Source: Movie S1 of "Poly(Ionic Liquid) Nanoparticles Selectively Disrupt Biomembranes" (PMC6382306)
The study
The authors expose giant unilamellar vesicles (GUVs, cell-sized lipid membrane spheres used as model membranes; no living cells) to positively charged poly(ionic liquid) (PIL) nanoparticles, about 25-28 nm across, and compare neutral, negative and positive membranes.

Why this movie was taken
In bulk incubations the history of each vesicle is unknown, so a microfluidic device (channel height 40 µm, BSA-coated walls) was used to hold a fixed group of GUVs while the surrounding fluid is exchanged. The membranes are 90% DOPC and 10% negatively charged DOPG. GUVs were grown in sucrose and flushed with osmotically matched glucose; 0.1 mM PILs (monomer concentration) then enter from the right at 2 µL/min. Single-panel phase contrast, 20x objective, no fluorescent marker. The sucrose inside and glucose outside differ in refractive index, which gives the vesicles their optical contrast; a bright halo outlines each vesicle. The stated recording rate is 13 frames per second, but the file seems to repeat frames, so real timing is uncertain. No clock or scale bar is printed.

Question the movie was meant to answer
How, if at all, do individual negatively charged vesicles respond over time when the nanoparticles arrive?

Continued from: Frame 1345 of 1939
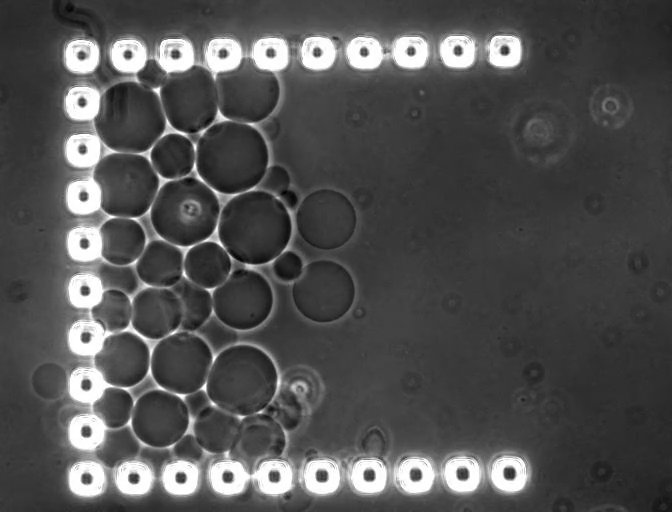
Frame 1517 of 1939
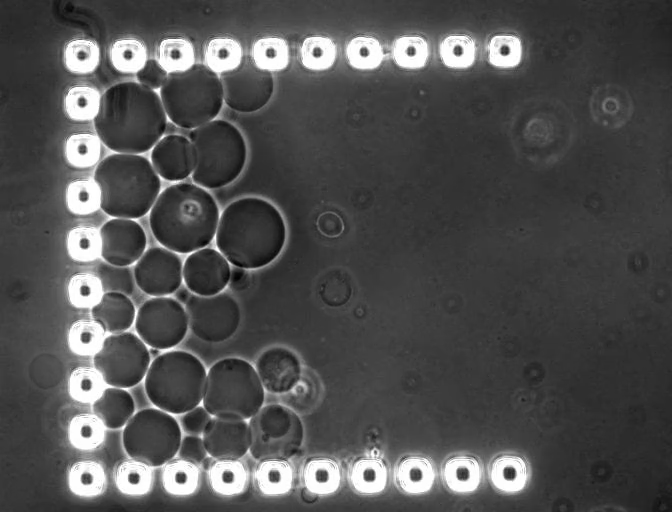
The leak-then-shrink sequence now runs to its end in the front vesicles and has reached the next layer, which fits cationic PILs advancing as neighbours are lost. The two pale mid-front vesicles contract with accelerating speed, the upper one to about two-fifths of its diameter and the lower to just over half, so roughly a sixth and a quarter to a third of their smooth area remains. Their lumens already match the surroundings while the rims stay closed, grow specks and, in the upper one, brighten. The missing bilayer is therefore probably being gathered into lipid-PIL aggregates on the membrane rather than lost in a burst. The earlier lower-front remnant ends as a granular clump, supporting this.

Beside the lower posts, one vesicle is pale while a smaller vesicle lying within its outline turns out dark and sharp, as expected if an outer bilayer takes the particles first and shields what it encloses.

Further back, the vesicle below the largest dark one pales and narrows by over 10%, and the outermost one under the upper posts by about a fifth. The largest dark one itself starts to narrow, by about 5%; several small vesicles fade from view. The large lower vesicle also narrows but stays dark, partly through squeezing. Deep vesicles still visibly hold sucrose, and lower rows slide into vacated space.

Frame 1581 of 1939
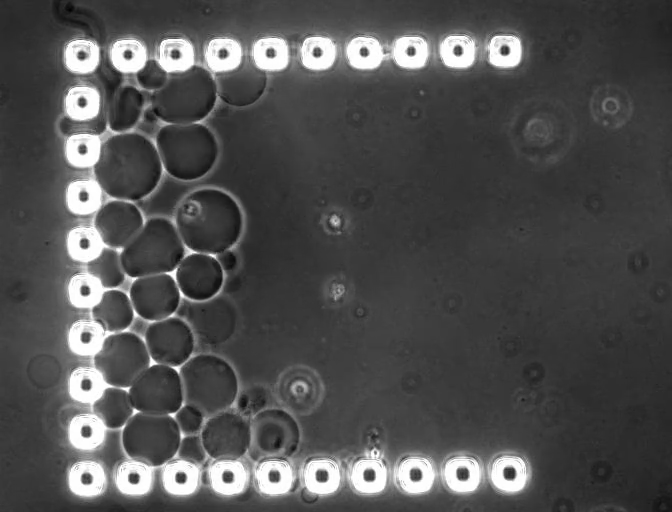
The exposed vesicles are completing their collapse onto themselves. The upper pale mid-front vesicle first turns angular, then crumples into a bright granular clump; the lower keeps a closed, shrinking ring longer, then condenses the same way. Such compact remnants fit lipid gathered with PILs better than bursting. The granular vesicle beside the bright body also breaks down into dark clumps, while the next pale one behind the front fades to a faint rim, its sugar probably exchanged.

The vesicle thought to hold an inclusion keeps its diameter and dark lumen as it slides rearward, and is deformed only when the pack lurches late on. The bright body does not travel with it: it stays where it has been from the start, first crossing the edge and then lying over the next vesicle. It was therefore outside all along, probably on the channel surface, and nothing was expelled.

Mechanical loss adds to this: a vesicle emerges behind the rear wall and drifts away. Late and abruptly, the large upper-rear vesicle loses its round outline within a few frames and its neighbours rush in. A small bulge then comes through the adjoining gap, so it was being squeezed out. The bulge is far smaller than the vesicle that vanished, so partial rupture with loss of contents is also plausible.

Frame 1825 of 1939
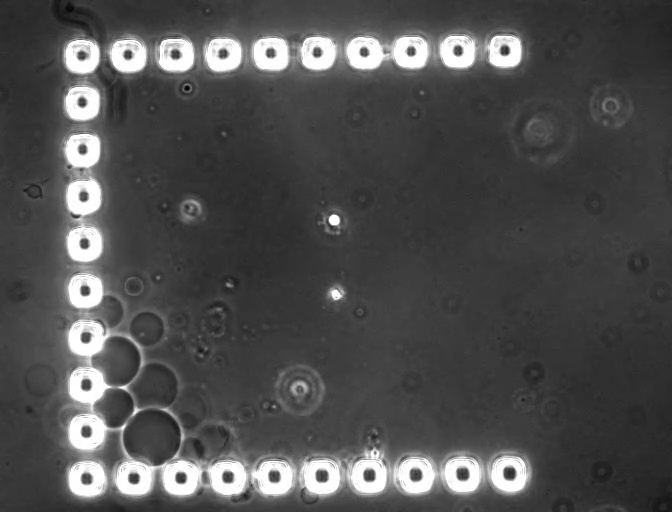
The pack is now emptying by two routes: leakage with collapse, and loss through the posts. The upper half goes early and quickly, and extrusion is seen directly: vesicles press into the rear gaps, bulge out on the far side as they shrink from inside, and come free behind the wall as stretched ovals and teardrops, still closed and fairly dark. Their fluid bilayers can therefore pass a narrow gap without breaking, although rupture may explain some losses. The last two lodged there bulge through and dwindle more slowly. Shrinkage and loosened contacts probably make passage easier.

Lower down, the membrane damage repeats more slowly. The pale vesicle ahead of the lower pack shrinks, turns angular and breaks into granular clumps; its neighbours pale and contract, and one ends as a small pale ring. An angular remnant beyond the wall suggests that escaped membranes collapse too. The two earlier mid-front remnants condense further and stay put, probably stuck to the channel surface.

The vesicles in the lower rear corner still hold sucrose; the large one keeps its size, probably through delayed exposure to PILs.

The bright body once taken for an inclusion remains in place after the pack has left, as expected for something fixed to the channel surface.

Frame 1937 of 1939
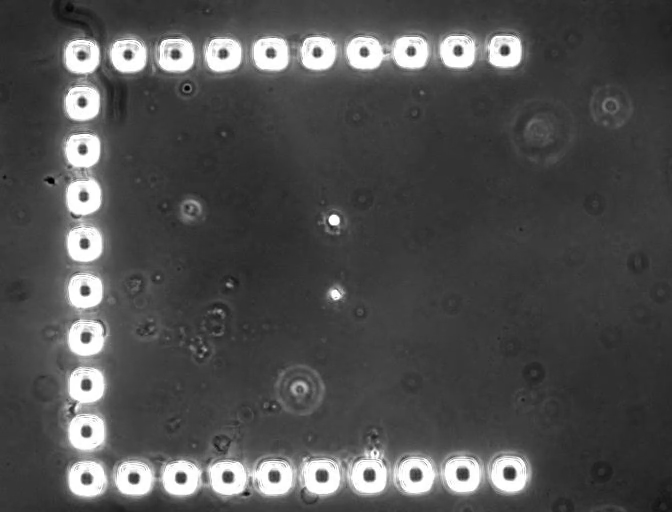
The last protected vesicles now fail or leave, so the deep corner's earlier survival was delay, not resistance, consistent with PILs reaching it late. The isolated vesicle just ahead of the rear wall shows the whole course in place: it pales, shrinks to a small closed ring, distorts and condenses into a granular clump, while the pale ring near it condenses sooner. Leakage through pores followed by gathering of the bilayer with bound PILs fits this better than bursting, which would leave no shrinking ring.

Other vesicles leave mechanically. The large dark one slides early into the corner and dwindles from inside view, probably squeezed out. A dark vesicle lodged in a nearby rear gap disappears from inside and within a few frames a dark vesicle appears beyond the wall, deformed at first and then rounder, so it kept its sugar on the way through. A pale vesicle then takes its gap, passes between the posts and crumples at their outer side, and the angular remnant farther out condenses as well, so escaped membranes also collapse. The last vesicle in the rear gap pales and shrinks from view, by leakage, passage or both. No intact vesicle of the pack is evident inside, only scattered clumps, probably stuck to the channel surface.

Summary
Giant vesicles have only a fluid anionic bilayer separating sucrose from glucose, so they can respond only through mechanics, osmosis and binding. Frame numbers are the safest clock; at 13 frames per second the file would last about 2.5 minutes.

To about frame 680, the vesicles kept their sugar and size. They jostled like a jammed foam, with abrupt slips near frames 137, 381 and 541, and again near 701. The outermost small vesicle then began to shrink and pale, followed by the large front vesicles from about 730-780. These had narrowed by 9-13% by 1013, losing contrast by varying amounts as they did so. Paling was clear along the front by 1117. The large mid-front pair had lost almost 30% of their diameter by 1345, contracted to closed rings by 1517 and condensed into clumps by 1581. Interior vesicles held their diameters meanwhile, and the sequence reached them later.

Many others were pressed out between the posts, some seen re-emerging dark and closed. By 1937 no intact vesicle of the pack was evident inside. PIL binding, pore opening and gathering of bilayer with particles probably explain the collapse.

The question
Yes: individual negatively charged vesicles lose area and optical contrast in overlapping phases, then shrink as closed rings and condense into granular aggregates. No fusion was seen, and bursting is not the main route, although the large upper-rear vesicle's sudden loss near 1577 may include partial rupture. The response is clear in the mid-front pair (frames 730–1581) and the isolated rear vesicle (1825–1937). The front-to-rear order fits PILs entering from the open side. In other work, anionic vesicles damaged by electric pulses either burst or stay closed and leaky while losing contrast [PMC8188222]; the loss of contrast here resembles the second outcome, though shrinkage to a clump goes further.

The cause is inferred, because particles are invisible, their arrival is unmarked and no particle-free or neutral control appears here. Paling shows loss of the sugar difference but not pore size. Vesicles hidden by posts or overlap have uncertain fates.

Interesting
Shrinkage and leakage are not in fixed proportion. By 1013 one mid-front vesicle had narrowed 9% with little loss of edge contrast, while the lower front one had narrowed 13% and lost a third. Bound PILs may take up or tighten bilayer, with pores of different lifetime. Moderately sure of the difference, less of the mechanism. Test: labelled lipid and PILs, soluble dyes of several sizes, and micropipette measurement of area and tension.

Deep vesicles fail late. Front bilayers may act as a sink that depletes PILs, or crowding may simply slow delivery. A small vesicle lying within a pale one stayed dark, which would fit shielding by the outer bilayer if it was enclosed. The delay is clear, its cause unknown. Test: fluorescent PILs, an inert tracer of similar size, and isolated vesicles at varied dose and flow.

The large mid-front vesicles end as compact bright bodies, whereas several deeper ones leave looser granular clumps. Particle-to-lipid ratio, vesicle size or surface sticking might set aggregate structure. This is tentative, because the sample is small and focus matters. The ring-like bright body and the supposed inclusion kept their positions throughout, so they were probably surface-bound and should not be counted as remnants. Test: dose series with confocal imaging and electron microscopy of remnants.

